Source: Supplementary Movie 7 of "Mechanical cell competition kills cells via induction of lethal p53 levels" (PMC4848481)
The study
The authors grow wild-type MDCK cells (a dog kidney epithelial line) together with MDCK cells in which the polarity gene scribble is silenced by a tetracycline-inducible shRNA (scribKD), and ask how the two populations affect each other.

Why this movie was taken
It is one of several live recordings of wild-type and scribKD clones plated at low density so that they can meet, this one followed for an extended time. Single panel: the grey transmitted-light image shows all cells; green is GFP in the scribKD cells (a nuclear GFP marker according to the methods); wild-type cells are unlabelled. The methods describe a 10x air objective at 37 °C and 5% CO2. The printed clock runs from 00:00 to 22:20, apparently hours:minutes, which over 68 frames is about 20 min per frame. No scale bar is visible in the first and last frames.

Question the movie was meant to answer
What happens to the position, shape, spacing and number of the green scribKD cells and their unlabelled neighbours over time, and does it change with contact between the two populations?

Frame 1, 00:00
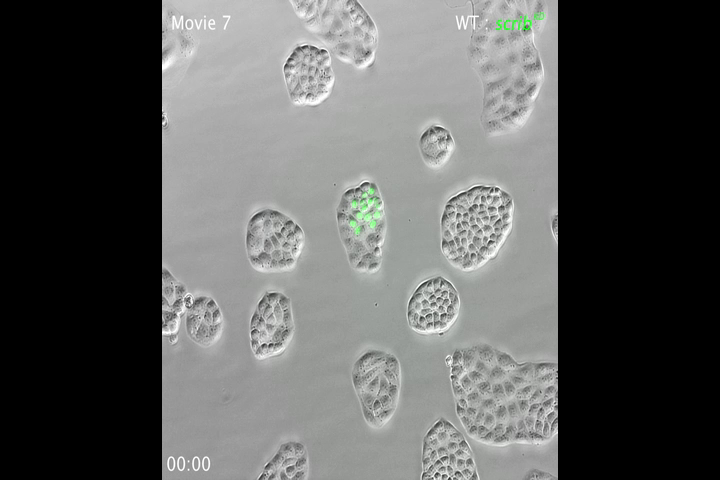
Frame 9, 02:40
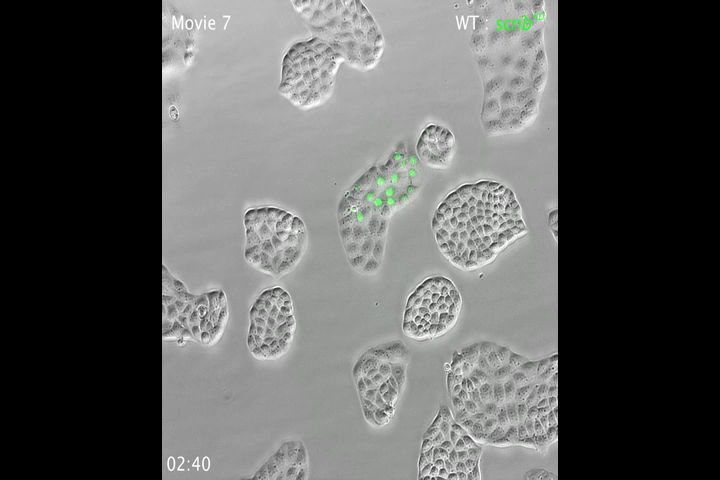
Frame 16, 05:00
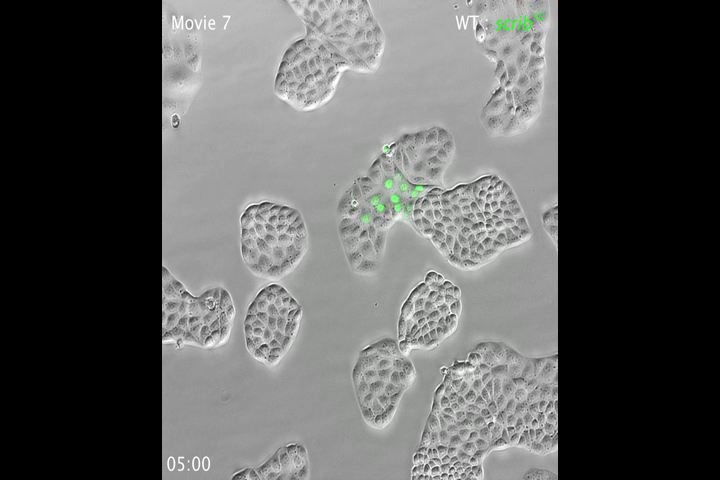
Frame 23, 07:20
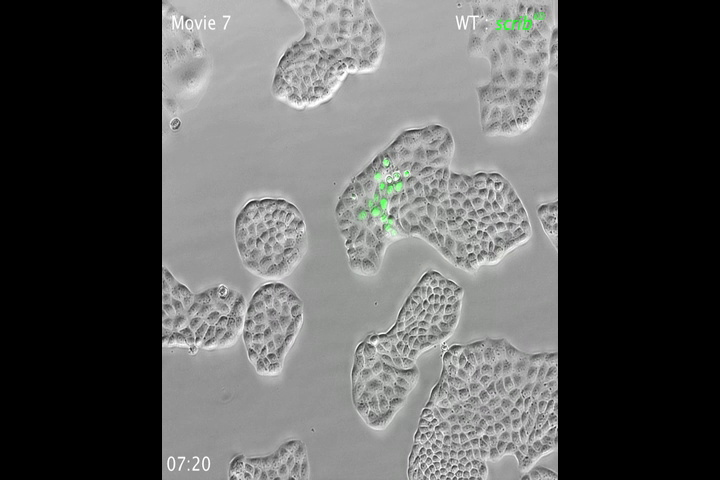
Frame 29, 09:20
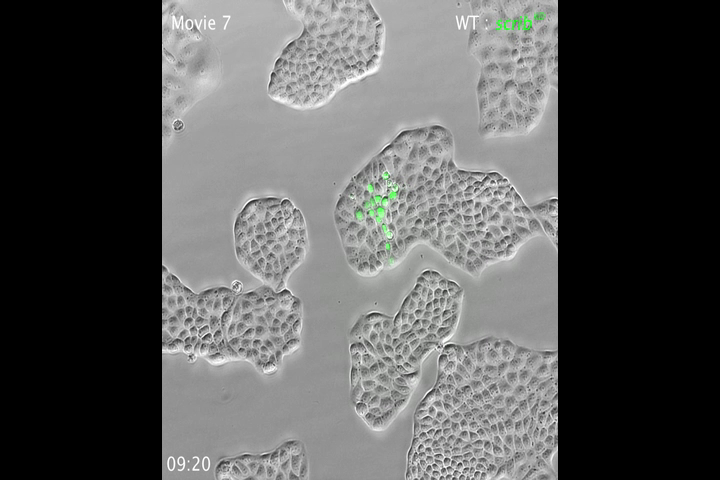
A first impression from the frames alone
The eventual losers start as the motile front of their island. Seen: from about 00:20 the scribKD-bearing end elongates by more than the length of the clone, with scribKD nuclei at or near the tip behind a broad lamella, while the unlabelled end barely moves. The nuclei stop and retreat once the two islands join. Established: work in MDCK competition and wounding has linked p53 elevation to leader-like migration. Inference: the same stressed state could make scribKD cells leaders at an open edge and losers once enclosed, so the fate would depend on available free edge. Alternatives are a push from the unlabelled cells behind, or chance polarisation of one island.

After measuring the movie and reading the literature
Doomed cells front one island before dying
In one small mixed island of kidney cells, the polarity-deficient cells stretched out at the front for about three hours, then moved back after meeting normal islands; the same laboratory has already described both this front position and a leader-then-loser pattern.

The first reader's description holds for one island. At 00:00 the central island already contains green scribKD cells with unlabelled cells mainly to the south. In 100 minutes it grows 1.42-fold and its front advances 38 pixels; it is the only one of eight islands measured to do so, though just two of the other seven lie wholly inside the analysis area. By frame 8 the leading green nucleus has gone about 48 pixels, against an initial clone length of 41, while the unlabelled rear edge hardly moves. Two corrections: unlabelled flank cells accompany the front, and the green lamella turns to the large island before being driven back.

Who drives the motion is untested: there is no traction map, and the unlabelled cells behind could not be tracked. Green nuclei spread apart, from 10.4 to 13.4 pixels by frame 8, which a simple push should not do. But the front-to-back gradient is not significant (10 nuclei, p=0.054), and spacing still rises after contact, until frame 15. Four front nuclei then retreat 12-24 pixels and the hull shrinks by frame 19. Active spreading is favoured by inference only.

Elsewhere the support is mixed and mostly by eye. Two of three other wild-type:scribKD movies show a green front (Movies 2 and 4); Movie 8's control mostly does not. One of three pure scribKD islands in Movie 4 spread strongly before touching wild-type cells. In homotypic Movie 5 a scribKD clone also fans out late, so wild-type partners may not be needed for spreading.

The paper already says that scribKD cells are always at the migrating front, with wild-type behind, and are then corralled and eliminated, citing this movie, and that only surrounded clones are efficiently removed. I viewed Fig 2 and Supp Figs 2 and 4, not Fig 1 or Supp Fig 3c. On p53, scribKD p53-/- cells still show contact-induced migration though they survive, so p53 is not required for it; a contribution stays possible.

The broader idea, that p53-high cells lead at a free edge and are removed by competition after closure, was later published by the same laboratory. I read its commentary, not the Science article.

Verdict: a real observation in one island, largely stated in the source, with its wider interpretation already in print. What is left is a kinematic hint that needs many islands and force measurements.

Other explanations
1. Push from unlabelled cells behind (about 20%). For: Fig 2j,k has wild-type cells starting about 2 h before scribKD cells; the rearmost green nucleus here also moved 12 px forward, so cells behind it may have moved. Against: green cells spread apart rather than crowd, and the rear edge is still. The paper leaves this open.
2. Chance polarisation of one island (about 20%). For: n=1, unequal spreading of three Movie 4 scribKD islands, Movie 8 control. Against: Movies 2 and 4, and the paper's 'always at the migrating front'.
3. Attraction to neighbouring islands. The front heads to the small, then the large one; one event cannot test it.
4. Drift, repeated frames or display artefact: not supported.

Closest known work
PMC4848481 (opened, source). Same: scribKD at the front, wild-type behind, then corralled and killed. Differs: does not quantify this event; push versus self-movement open.
PMC9091983 (opened), commentary summarising Kozyrska et al. 2022, Science 375:eabl8876. Same: p53/p21 elevation instructs leader behaviour at an edge and leaders are removed by cell competition after closure. Differs: wounded monolayers, not an isolated mixed scribKD island. The Science paper was not opened (not returned by searches).
PMC6110746 and PMC6358060: not opened, abstract openings only.
Left as new: only the kinematic detail of one island, stretching before collision and reversing after it.

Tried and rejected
Optical flow on unlabelled cells gave inconsistent jumps, so their motion is unmeasured. The first island-edge comparison was contaminated by debris and label leakage and was replaced by a check. Outlines in a check carry a halo and merge with a neighbour from frame 7, so outline numbers stop at frame 6. No micrometre speeds without a scale bar. Movie 5 is not a clean negative: in its scribKD:scribKD half the green clone also fans out, with a downward point, at frames 130-144. Movie 11 is sampled every 3 h and shows an elongated surviving clone, too coarse to test p53 necessity.

